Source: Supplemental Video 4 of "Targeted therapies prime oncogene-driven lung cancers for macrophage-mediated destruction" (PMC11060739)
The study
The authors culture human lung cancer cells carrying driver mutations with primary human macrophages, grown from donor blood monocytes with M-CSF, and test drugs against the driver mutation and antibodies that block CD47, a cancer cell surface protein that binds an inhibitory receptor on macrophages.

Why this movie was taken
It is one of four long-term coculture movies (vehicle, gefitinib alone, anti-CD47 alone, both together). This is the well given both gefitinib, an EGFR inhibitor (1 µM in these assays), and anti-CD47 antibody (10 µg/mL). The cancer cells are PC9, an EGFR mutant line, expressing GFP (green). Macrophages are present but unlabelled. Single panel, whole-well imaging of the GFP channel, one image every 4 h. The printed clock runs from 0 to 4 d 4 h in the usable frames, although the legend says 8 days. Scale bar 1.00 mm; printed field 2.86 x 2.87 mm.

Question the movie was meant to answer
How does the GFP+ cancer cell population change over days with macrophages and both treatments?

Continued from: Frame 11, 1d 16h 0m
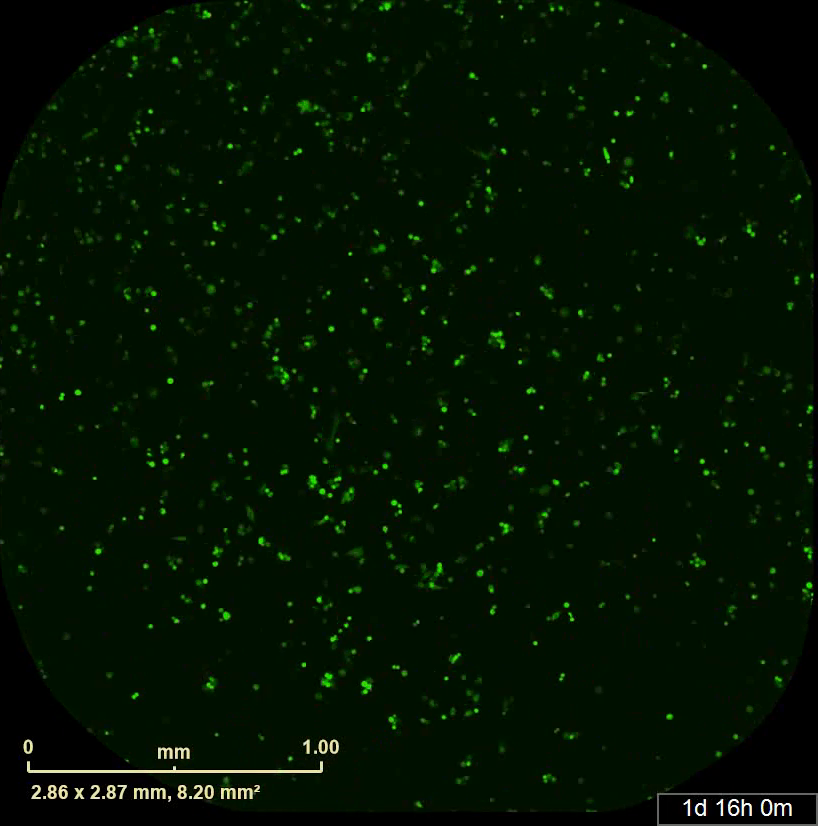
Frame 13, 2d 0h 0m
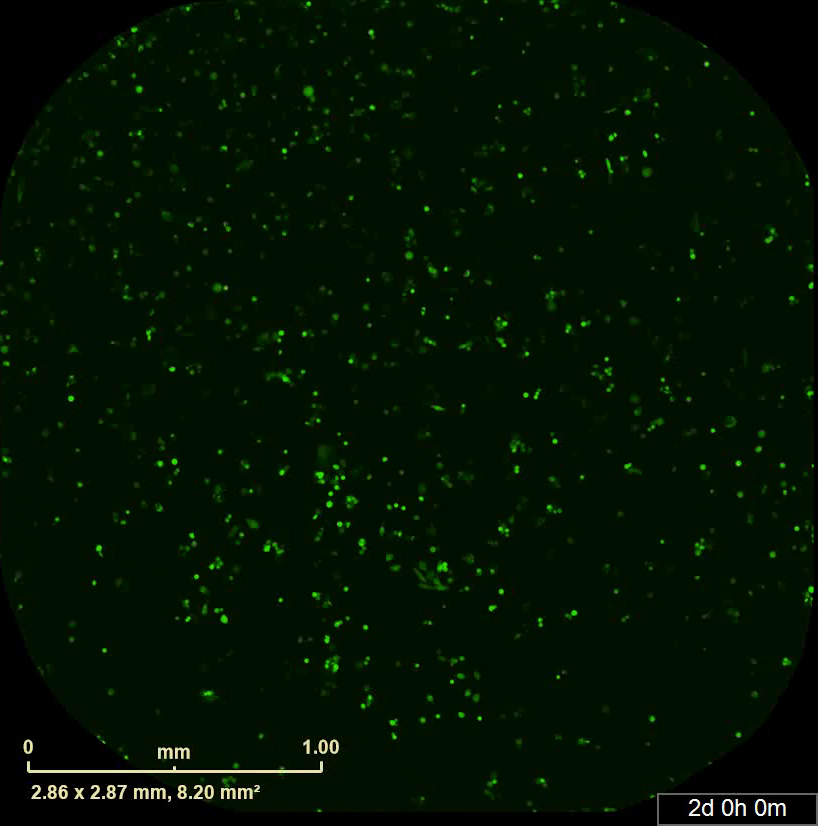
The cancer population is shrinking fast, not just dimming: about 440 cells can be told apart at 2 d, and detectable GFP covers little more than a third of its 8 h area. The denser region leads, losing more than a quarter of its bright cells in these 8 h, while the sparser half loses few. Over the same two days the companion gefitinib-alone well kept its cells attached and did not thin, and total GFP rose in the anti-CD47-alone well. The fall here therefore needs both treatments, most simply because antibody-armed macrophages remove cells while gefitinib stops survivors from replacing them. Gefitinib may also weaken cells and prime them for uptake, which GFP cannot show.

A minority still holds on. In the sparser half, the anchored cluster now has several distinct, roughly parallel spindles about 60-100 µm long, and the rod in the denser region keeps nearly its place beside other elongated cells. These are probably PC9 cells that have evaded engulfment so far; spreading shows attachment, not division or lasting tolerance.

The long, faint body near the middle has shortened, broadened and shifted roughly 70 µm, so it is probably a crawling cell, either a PC9 cell or a macrophage carrying residual GFP.

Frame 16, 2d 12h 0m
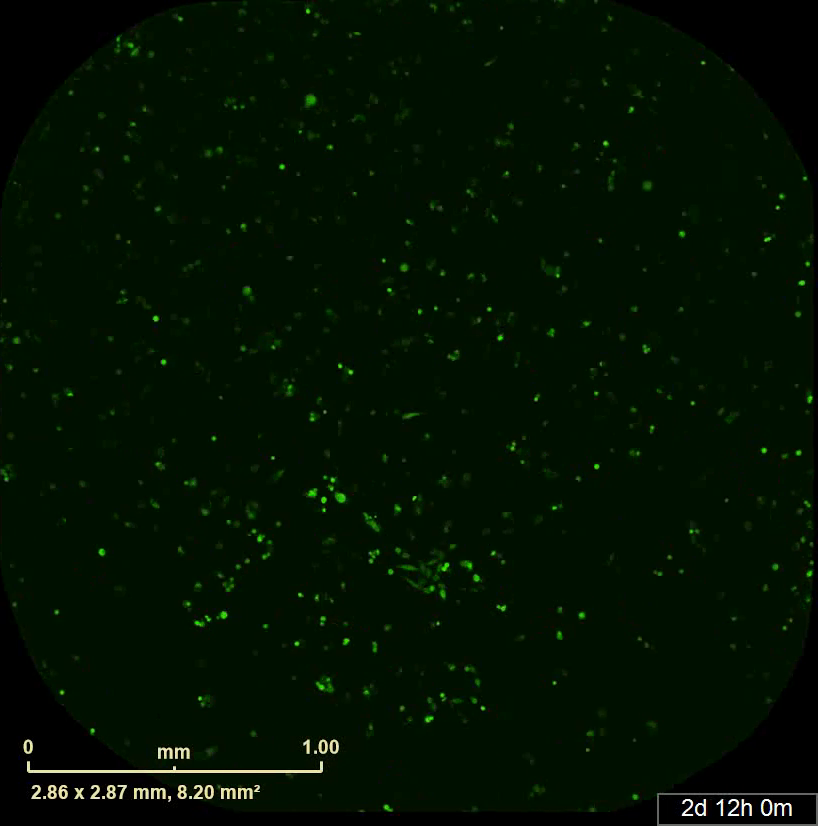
The cancer population keeps falling at every step from 2 d to 2 d 12 h, from about 440 resolvable cells to about 270. The initially denser region is hardest hit, losing half of its detectable GFP in these 12 h against less than a third in the sparser half, and many of its remaining cells are faint. Macrophage clearance with gefitinib blocking replacement is the likely cause; apoptosis may contribute, and detachment remains possible. One group of round cells shows a plausible handover: it became a ring, then a dim body with bright specks, then an elongated body about 70-85 µm long. A macrophage digesting several cells would look like this, but so would PC9 cells flattening together.

Only a minority of survivors are visibly spread. The anchored spindle cluster has widened from roughly 125 to 190 µm; spreading or joining cells could explain this without division, which gefitinib should restrain. A bright spindle nearer the middle has crawled about 100 µm with its shape kept, so it is probably a living, drug-tolerant PC9 cell. The denser region's rod has faded to a dim streak in nearly the same place.

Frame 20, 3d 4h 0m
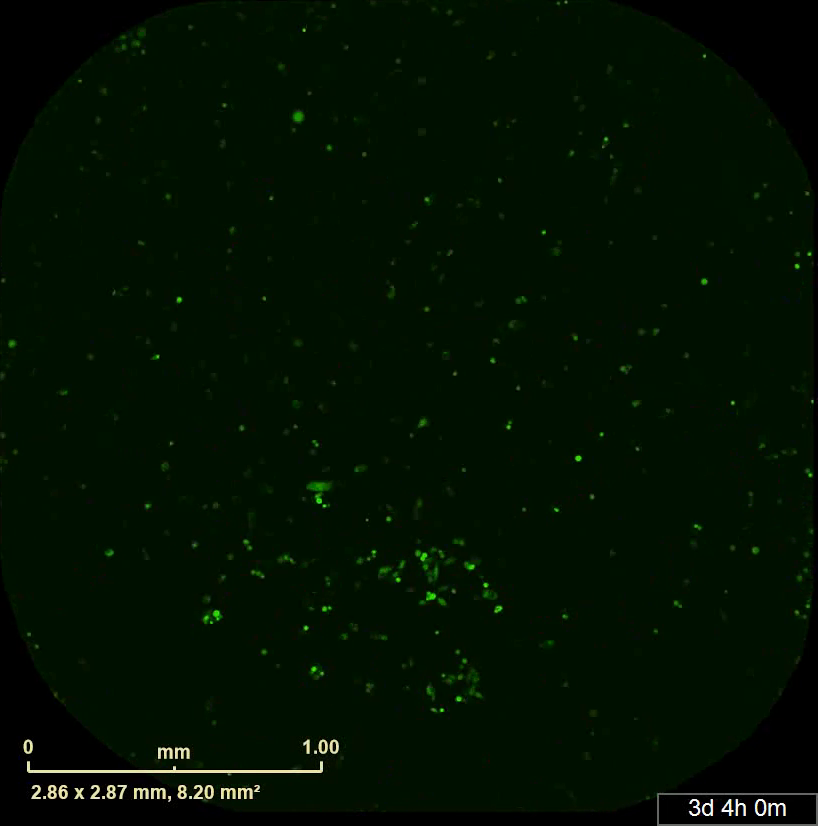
The cancer population keeps collapsing, and the loss is steady rather than a single burst, with detectable GFP halving in about 19 h. By 3 d 4 h the initially denser region holds mostly isolated, faint cells, while the brightest survivors sit in groups in the sparser half. Macrophages taking cells one by one would give such asynchronous loss. In the companion gefitinib-alone well about as many cells are visible now as at 2 d, so apoptosis from the drug alone is not enough, though it may help; detachment could still contribute.

One group of round cells near the middle offers another possible engulfment. Within 4 h a broad, diffuse body appeared among them; it then spread into a flat shape about 90 µm long as most of its round neighbours disappeared. A macrophage taking up cells and filling with their GFP fits this. But a large, faint, shape-changing cell had lain just beside this group from about 20 h until 2 d 8 h, so the body may be that cell moving in.

The parallel spindles gave way to packed round cells, then a looser mixed cluster. Two other groups have tightened, consistent with continued macrophage traction. The crawling spindle has stayed compact or short, still bright. No survivor group shows clear outgrowth.

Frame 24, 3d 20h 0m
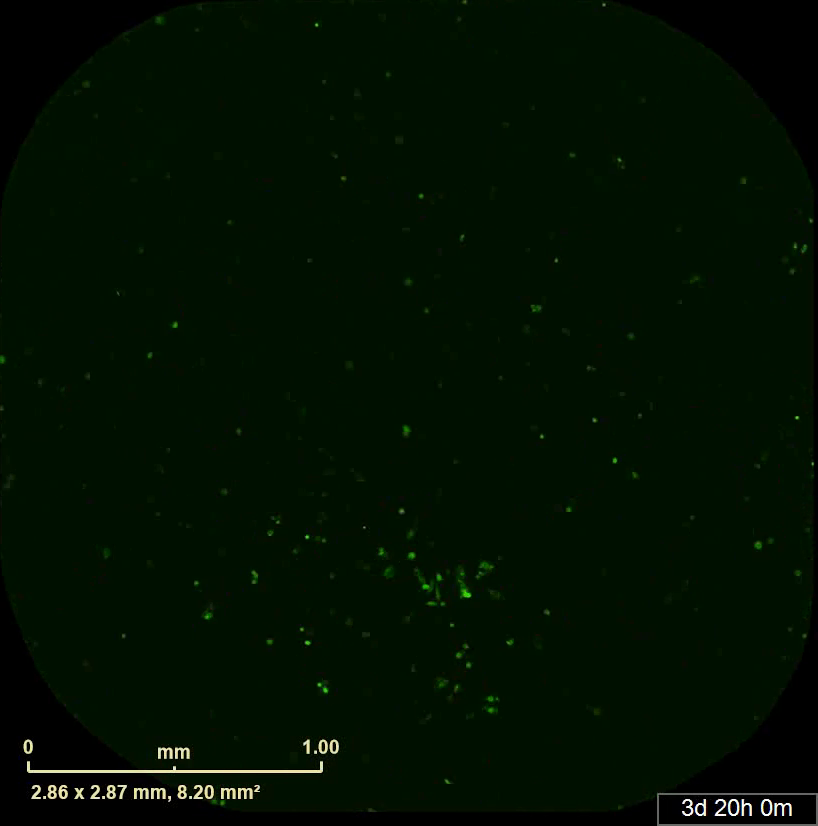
The cancer population keeps shrinking, and even the sheltered groups in the sparser half are now losing cells. The isolated faint cells elsewhere have thinned further, and only about 70 cells can be told apart. In the lower of the two main groups, a dim pack resolved into about a dozen brighter round cells by 3 d 12 h, then dwindled to fewer than ten. Rounding before loss fits cells that loosen their hold, whether from gefitinib or from macrophages pulling at them, and would ease uptake, though floating away is possible.

The flat body I suggested might be a GFP-filled macrophage contracted to a bright sphere about 40-50 µm wide by 3 d 8 h and was gone by 3 d 12 h, leaving only small cells nearby. Such abrupt loss favours a large PC9 cell retracting and then lysing, detaching or being engulfed over slow digestion of cargo, although a loaded macrophage could also detach.

The neighbouring survivor group packed into round cells, then opened into spindles again. The lone crawling cell nearer the middle lengthened, flattened and became compact again while keeping its total GFP. Some PC9 cells therefore probably remain alive and attached, without clear outgrowth.

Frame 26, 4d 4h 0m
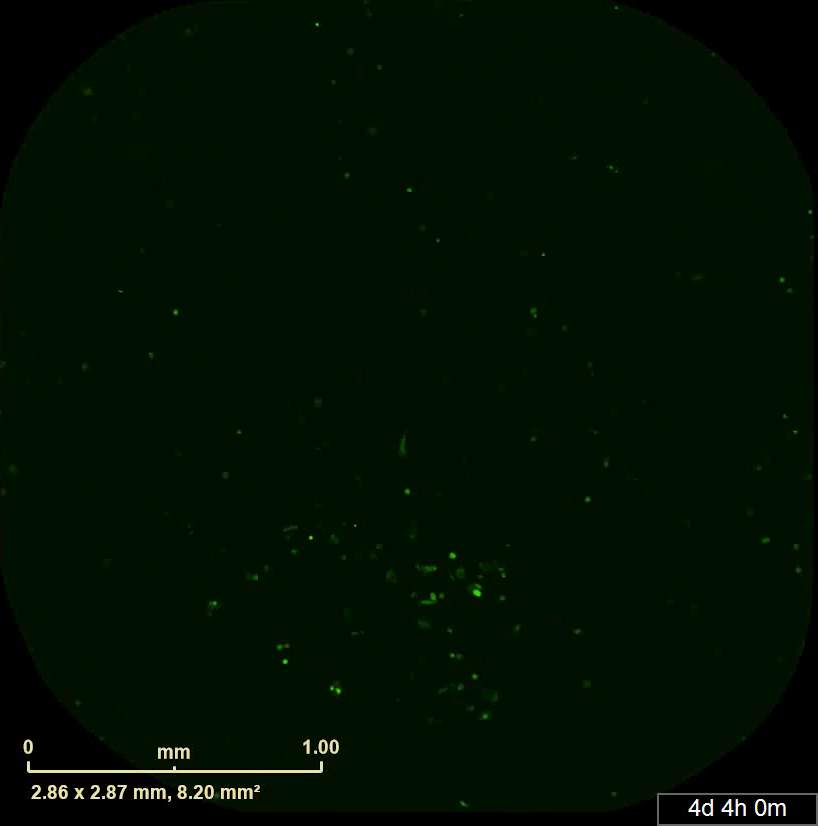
The cancer population is still shrinking, and the best-surviving group is now breaking up. Over these 8 h its parallel spindles gave way to separate round cells and dim, flat bodies, leaving one very bright round cell and a short elongated cell that has kept nearly its place. Macrophages removing weakened, non-dividing cells would explain this. In the group below, a bright cluster of round cells faded into diffuse patches with few bright cells left, as digestion inside macrophages could produce, though flattening or detachment is possible.

Nearer the middle, a compact bright body stretched within 4 h into a tapered cell about 70-80 µm long and held that shape. Followed from frame to frame, it appears to be the same cell as the crawling spindle of 2 d 12 h, which has alternated between stretched and compact forms for two days. That favours a drug-tolerant PC9 cell over a macrophage with digesting cargo, although its total GFP has now begun to fall.

By 4 d 4 h about 45 clear cells remain, without visible regrowth. At this time the companion gefitinib-alone well still holds hundreds of attached cells, and the anti-CD47-alone well has cleared its upper part but grows a dense focus below, so neither treatment alone gives this depletion.

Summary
PC9 cells depend on mutant EGFR for survival and on CD47 to restrain macrophage engulfment; here gefitinib and anti-CD47 target both. About 1,000 mostly single, round cancer cells were present at 0 h. Over the first 12 to 16 h they gathered into clumps, rings and crescents that then kept tightening and breaking up, probably under traction from unlabelled macrophages. Detectable GFP peaked near 8 to 12 h and then fell at every step: by nearly a fifth at 1 d, by half at 1 d 16 h and by almost four fifths at 2 d 12 h. Loss began in the denser half and reached the last sheltered groups in the sparser half by 3 d 20 h. From about 1 d a minority spread into spindles, often reversibly. At 4 d 4 h about 45 clear cells remained. Because gefitinib alone did not deplete its well and anti-CD47 alone did so only regionally, the likeliest reading is that antibody-armed macrophages remove cells while gefitinib prevents replacement and perhaps weakens them. Neither engulfment nor apoptosis was directly visible.

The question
The GFP+ population falls almost to nothing. It holds for about 16 h, declines clearly from 1 d, and shrinks with a halving time near 19 h between 1 d 8 h and 3 d 4 h, faster afterwards. The file's later frames, beyond those annotated here, continue this: about 18 clear cells at 4 d 20 h, and at 8 d 8 h one clear cell and a few faint spots, with no regrowth. Over the same clock the vehicle well grew to fill its floor; the gefitinib-alone well kept hundreds of spread, dimming cells; and the anti-CD47-alone well lost its upper part but grew a dense focus below. The combination therefore outperforms either agent here, with one well per condition. GFP alone cannot separate death, engulfment and detachment.

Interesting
1. Survivors cluster in the lower, sparser half, while the initially densest region is emptied first. The anti-CD47-alone well also kept its cells in the lower part and lost those above. The shared side suggests uneven macrophages, or neighbours protecting one another; the cause is unknown. Replicate wells with labelled macrophages and controlled seeding would test it.

2. Cells stay round and clumped in both wells given anti-CD47, but spread in both wells without it, although macrophages are present in all four. Clumping therefore follows the antibody, not gefitinib or PC9 stickiness. Macrophages may gather targets well before clearing them, or the antibody may bridge cells or hinder adhesion. Imaging labelled macrophages every few minutes with a pH-sensitive dye on the cancer cells would show engulfment; macrophage-free wells and monovalent anti-CD47 would test bridging.

3. One probable PC9 cell near the middle can be followed from 2 d, alternating between spindle and compact forms as it crawled. In the later frames it rounds up at about 4 d 16 h, stops moving and slowly fades. It could be a drug-tolerant cell that finally died or was engulfed, though 4 h gaps leave some doubt over identity. Nuclear and ERK reporters, a caspase dye, and regrowth after drug washout would test this.

